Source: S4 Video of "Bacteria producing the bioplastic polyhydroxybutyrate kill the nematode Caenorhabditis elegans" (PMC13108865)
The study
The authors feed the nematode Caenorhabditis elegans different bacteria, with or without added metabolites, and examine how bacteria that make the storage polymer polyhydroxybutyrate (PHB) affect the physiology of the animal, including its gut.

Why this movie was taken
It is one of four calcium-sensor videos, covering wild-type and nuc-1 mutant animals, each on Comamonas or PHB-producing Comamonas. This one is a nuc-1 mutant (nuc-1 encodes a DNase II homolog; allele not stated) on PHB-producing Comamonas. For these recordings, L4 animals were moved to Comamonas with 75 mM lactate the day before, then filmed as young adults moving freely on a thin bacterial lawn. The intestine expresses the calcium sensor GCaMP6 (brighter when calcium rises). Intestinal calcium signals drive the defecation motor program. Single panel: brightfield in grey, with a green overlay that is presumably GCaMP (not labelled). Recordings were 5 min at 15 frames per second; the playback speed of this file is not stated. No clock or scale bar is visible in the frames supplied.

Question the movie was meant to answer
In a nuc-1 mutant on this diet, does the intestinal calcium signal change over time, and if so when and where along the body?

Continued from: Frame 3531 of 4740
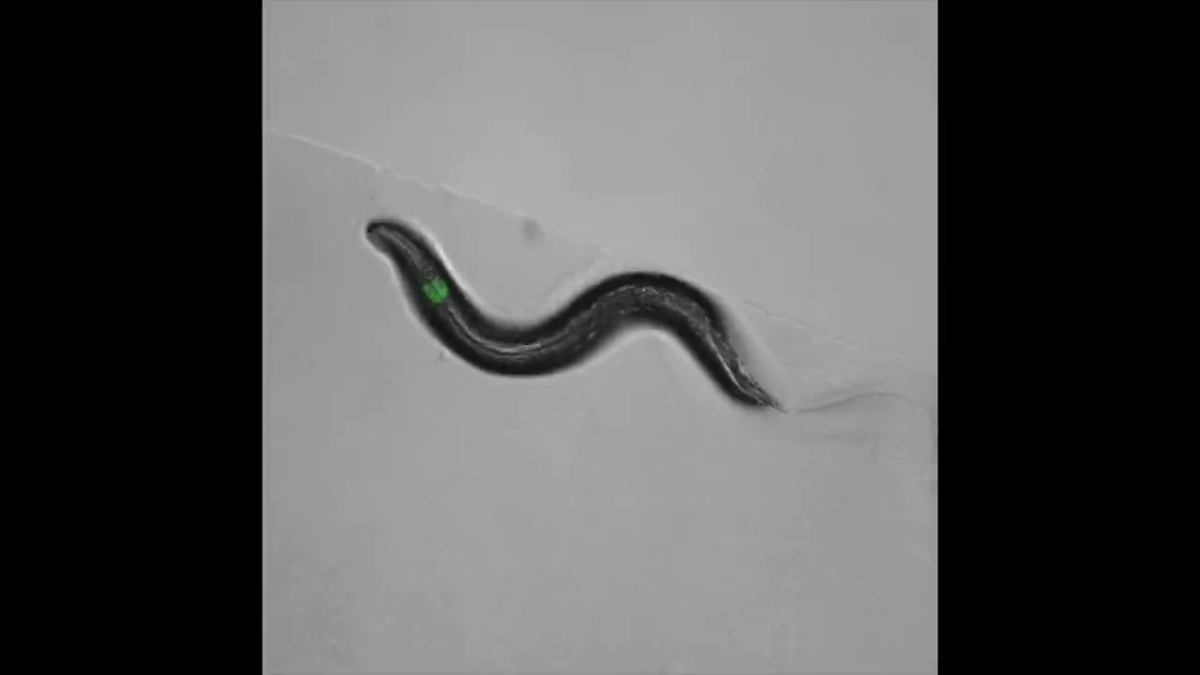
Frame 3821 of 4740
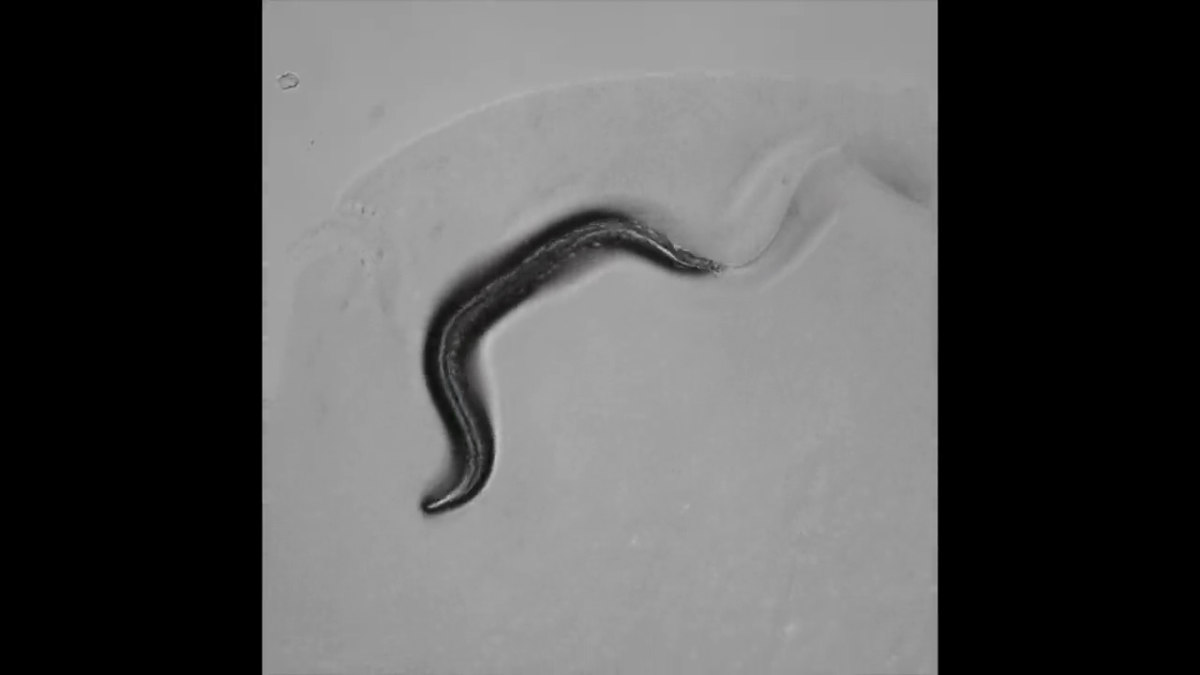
The posterior pacemaker fires its fourth large calcium rise, late. Its onset comes about 67 s after the third, against 60 s for the two earlier intervals, so the rhythm persists in this nuc-1 mutant on PHB-producing food but its length varies by several seconds.

The first-ring cells brighten beyond their plateau about half a second before the posterior gut is fully lit, when the tail shows only a trace, and then climb further as it fires. The earlier plateau was therefore not just sensor or display saturation. The step couples the two ends in time, but the first ring moves at least as early as the tail, so the movie does not show the tail recruiting the front. A shared signal or spread below detection could do this; the middle gut still shows no rise.

Calcium then falls at both ends, the posterior signal again lasting longest near the tail. By about 10 s only faint specks remain, and by 13–16 s no signal is detectable, as expected if pumps clear the cytosol and the next anterior ramp has not visibly begun. Between about 3 and 5 s after onset the animal is slightly shorter and fresh marks appear just behind the tail, at the phase seen in earlier cycles. They are probably from expulsion, though poor focus blurs the contraction.

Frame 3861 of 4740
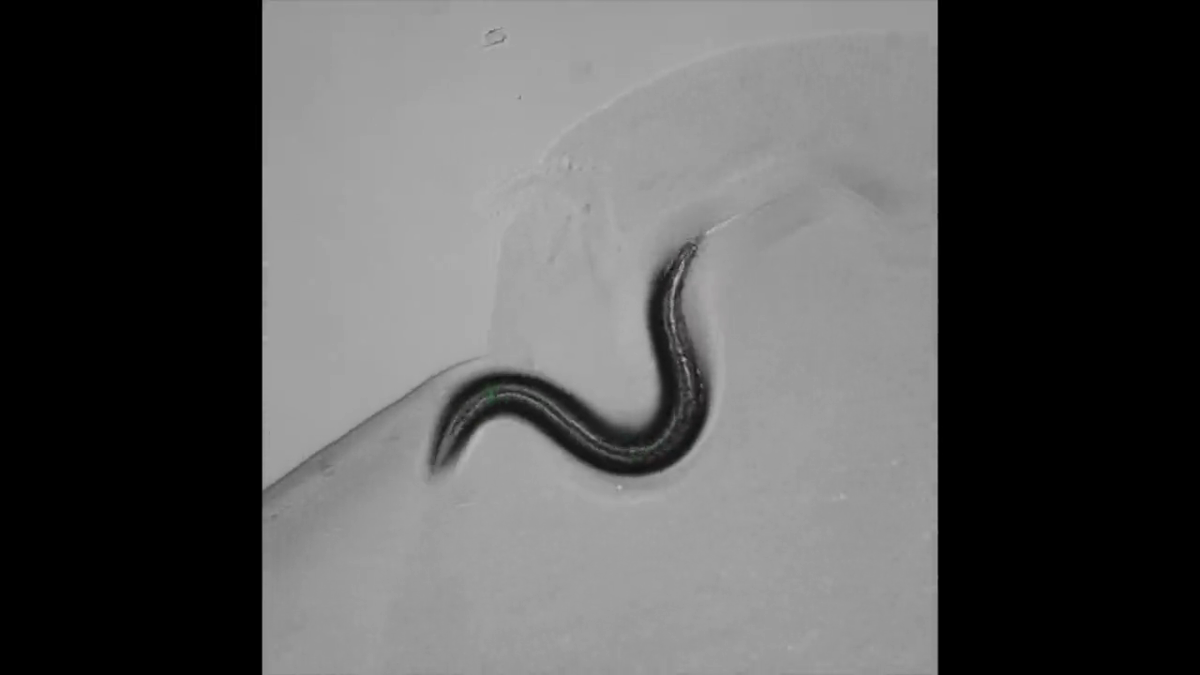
The first-ring cells may be starting their fifth observed calcium ramp, about 18–20 s after the fourth spike. GCaMP just behind the pharynx goes from undetectable to traces, then to a small, faint patch in under 3 s at the recorded rate. The signal is close to flicker and the turning body changes how well these cells are seen, so this is a first hint rather than a secure rise. The timing supports it: earlier ramps also became visible about 20 s after a spike, so the recovery phase seems to recur regularly. Calcium entry or leak may now be starting to outpace pumping in these cells.

The posterior and middle gut show no detectable rise, as expected with at least 40 s left on this animal's 60–67 s rhythm. The body wall muscles drive forward crawling, and the head swings away as it nears the straight border. No posterior contraction accompanies this early ramp.

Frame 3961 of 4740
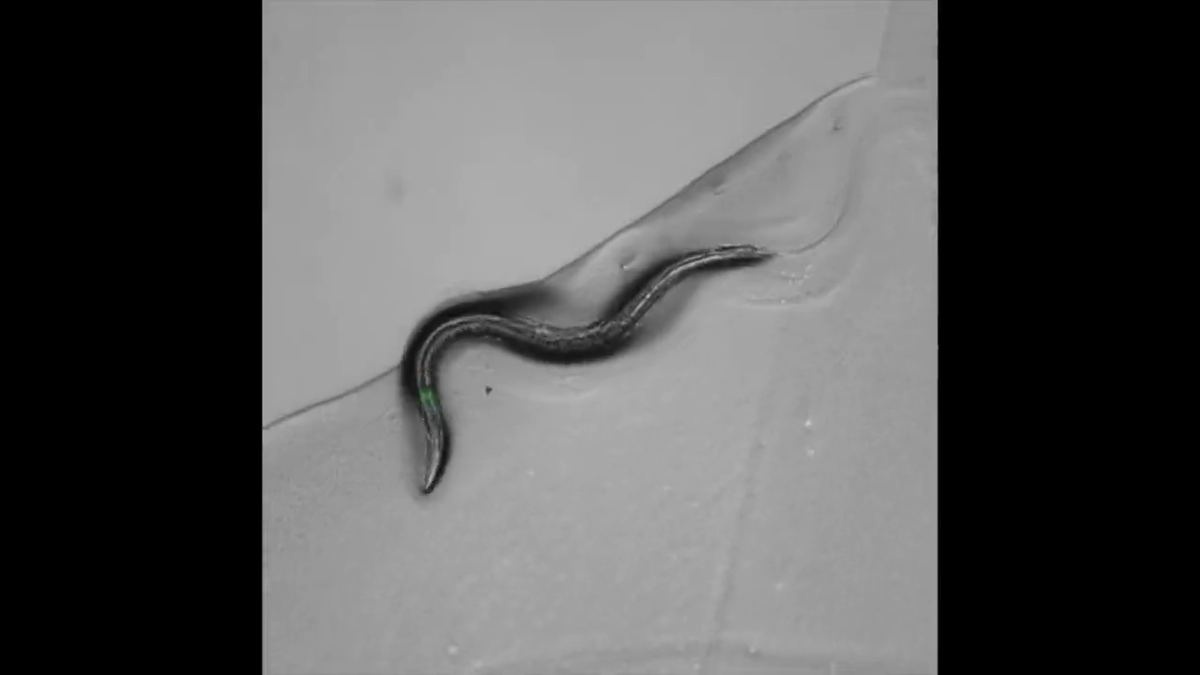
The first-ring cells continue their fifth slow calcium climb, now about 20–27 s after the fourth spike. Over less than 7 s at the recorded rate, GCaMP behind the pharynx rises, with flicker, from a faint patch to a somewhat brighter band across the gut, which makes the start of this ramp more secure. It stays in the same short stretch and does not spread backward, so either calcium builds up only in these cells or the gut behind them cannot show it. Slow entry or store leak outpacing pumping could drive the rise, as I suggested earlier. The body also comes into sharper focus, so part of the gain may be optical.

The posterior pacemaker shows no detectable rise, as expected with more than 30 s left on this animal's 60–67 s rhythm.

Meanwhile, the animal's head touches the border and bends back within about a second, and the body follows alongside it. This is probably touch or chemical avoidance, and the anterior ramp continues through it. I see no posterior contraction.

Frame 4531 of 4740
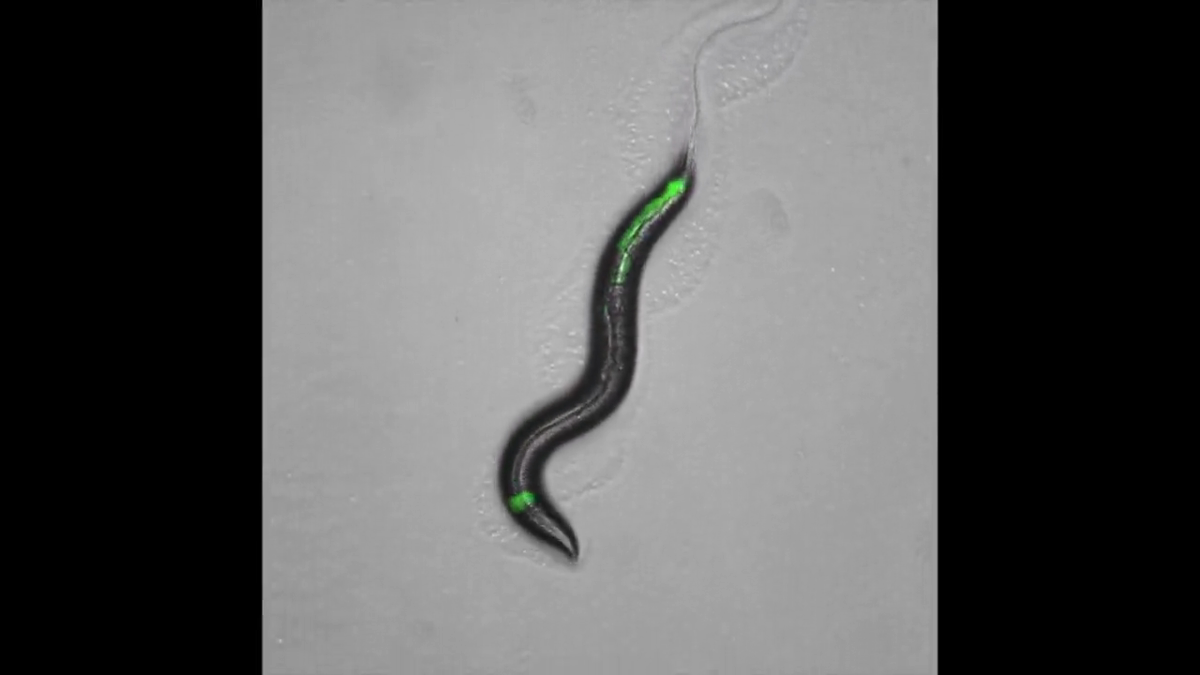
The posterior pacemaker fires its fifth large calcium rise, about 61 s after the fourth. The four intervals are now about 60, 60, 67 and 61 s, so this nuc-1 mutant on PHB-producing food holds a steady rhythm with one late beat, at or slightly beyond the slow end of the usual wild-type range.

The first-ring cells complete their ramp early, then hold GCaMP near a plateau for roughly 20 s while the tail gut stays silent. The first ring then steps brighter while the tail still shows nothing, and about half a second later the posterior gut is lit, brightest next to the tail and breaking into narrower patches forward. The repeated step ties the two ends to one event, but again the movie gives no sign that the front is recruited from the tail; a posterior rise below detection could still have come first. The middle gut shows at most faint specks, so a wave crossing it remains unproven.

The body is 2–3% shorter soon after onset, hardly more than its normal variation, and about 7% shorter by 4 s, when the head is drawn in and the tail end looks blunter. The later change is probably the anterior step of the defecation program; a posterior contraction is weak or missed. I see no expulsion yet. The animal has left the border and crawls forward.

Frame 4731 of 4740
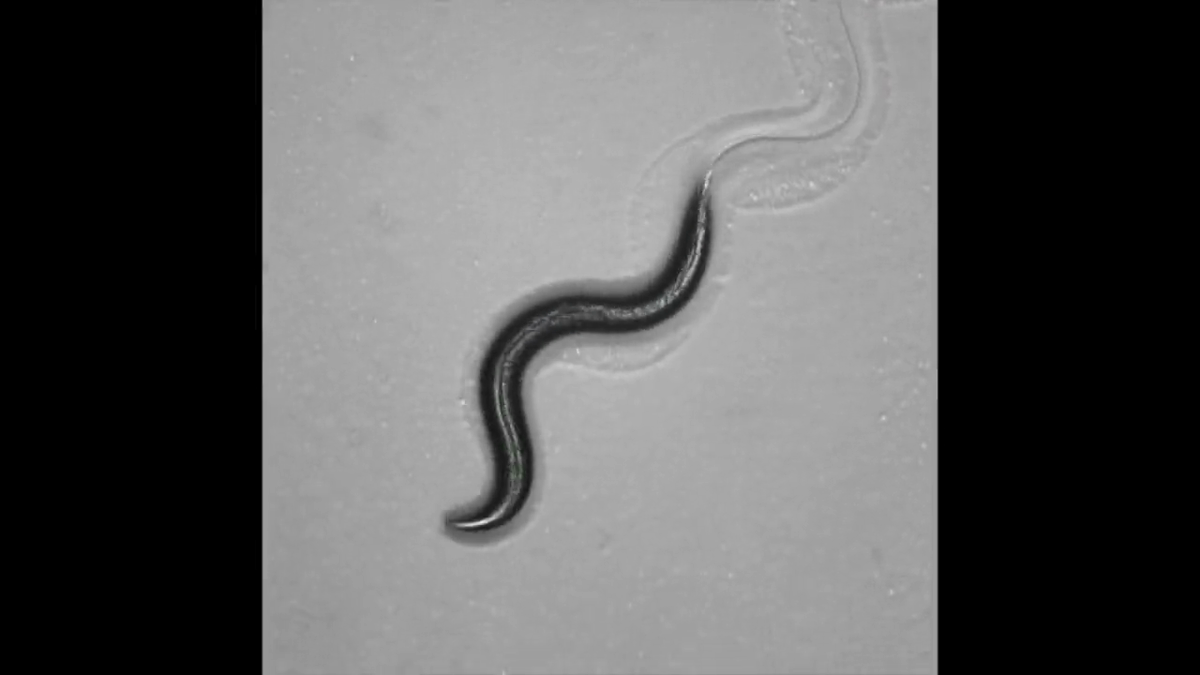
The intestine recovers from its fifth spike, and the recording ends in the quiet phase before the next visible ramp. Posterior GCaMP dims sharply within about 2 s at the recorded rate, is a faint streak by 4–5 s and is undetectable by about 7 s. The first ring lags slightly, still clear at 2 s and only traces from about 7 s. Its last specks are no larger than flicker. Pumps are probably clearing the cytosol at both ends while stores refill.

This time a weak streak remains some way forward of the tail, so the retreat toward the tail described earlier is less distinct: the signal mostly fades in place, giving no evidence of wave direction.

About 1 s in, roughly 5 s after the spike began, a small looped mark appears just behind the tail and is left in the track, while the body returns to full length. Similar marks appeared at about this phase after all four earlier spikes, so they belong to the cycle rather than to lawn texture. They are probably from expulsion or the tail movement that goes with it, although gut contents are not seen leaving. The body wall muscles then keep driving forward crawling.

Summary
The intestine is its own pacemaker: from earlier work, IP3 receptors periodically release stored calcium, gap junctions share the signal between cells, and pumps then clear it. The recording starts at frame 241, after a title card, and lasts 5 min at 15 frames per second. In it this animal's posterior gut spiked five times, beginning about 33, 93, 154, 221 and 282 s in, at intervals of 60, 60, 67 and 61 s.

Each cycle had three phases. Both ends darkened within about 10–16 s of onset. The first-ring cells behind the pharynx then brightened slowly, becoming visible about 20 s after a spike, and slowed or levelled before the next one, most clearly in the last two cycles. Finally the posterior gut, about the last 35–40% of the body, lit within about 1 s, and the first ring stepped higher at the same time or up to half a second earlier. The anterior ramp is probably slow calcium entry or leak, and the spike store release, but neither was tested. Crawling, turning and a reversal did not visibly disturb the ramp.

The muscles also follow the cycle. The body shortens only slightly in the first 2 s, then by about 5–10% near 4–5 s, when a fresh mark appears behind the tail. This fits a weak posterior contraction, then anterior contraction and expulsion, though gut contents were not seen leaving.

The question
Yes: intestinal calcium changes rhythmically in this nuc-1 mutant on PHB-producing food. Spikes peak near frames 753, 1649, 2561, 3561 and 4473 and involve the posterior gut, strongest near the tail, together with the first ring. Within the posterior gut the hindmost cells led slightly in the second and third spikes. Between spikes only the first ring shows signal: faint at frames 241, 2061 and 3861, bright at 1491 and 3181. By 4731 it is almost gone. The middle gut shows no rise in any cycle, and no wave is seen crossing it.

In the study's other three recordings the middle gut does light during spikes, and the intervals are shorter: 43–54 s in wild type on Comamonas, 42–54 s in nuc-1 on Comamonas, and an irregular 24–54 s in wild type on PHB-producing Comamonas. This animal is therefore the slowest and has the most restricted signal of the four, but one animal per condition cannot separate genotype and diet from individual variation.

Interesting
1. The first ring ramps long before the tail fires and steps up no later than it. High calcium there does not seem to set spike timing, yet a posterior rise below detection could still come first. The ramp is well supported, its cause is a guess, and an anterior signal between spikes also occurs in the controls. Test: image a brighter or ratiometric sensor at full frame rate in wild type and nuc-1, with itr-1 (IP3 receptor) or TRPM-channel mutants.

2. The two ends rise together while the middle stays dark, and the posterior signal stops at nearly the same place in all five spikes. Because the middle gut lights in the other recordings, dark tissue alone is a weaker explanation; failed propagation, patchy sensor expression or display scaling remain. Confidence in true silence is moderate to low. Test: use a red calcium sensor with a calcium-insensitive reference in many animals, with and without the gap-junction protein INX-16.

3. The later shortening and tail mark recur near 4–5 s, while the early posterior contraction looks weaker than the 3–5% shortening seen at 0.5–2 s in the Comamonas-fed controls. Earlier work proposes that NLP-40 from the anterior intestine starts the neural expulsion step (PMC9120479), so a spiking first ring might be enough for it even with a dark middle gut. This is a guess from one animal. Test: score both contractions and expulsion alongside calcium, and image proton release with a pH sensor.

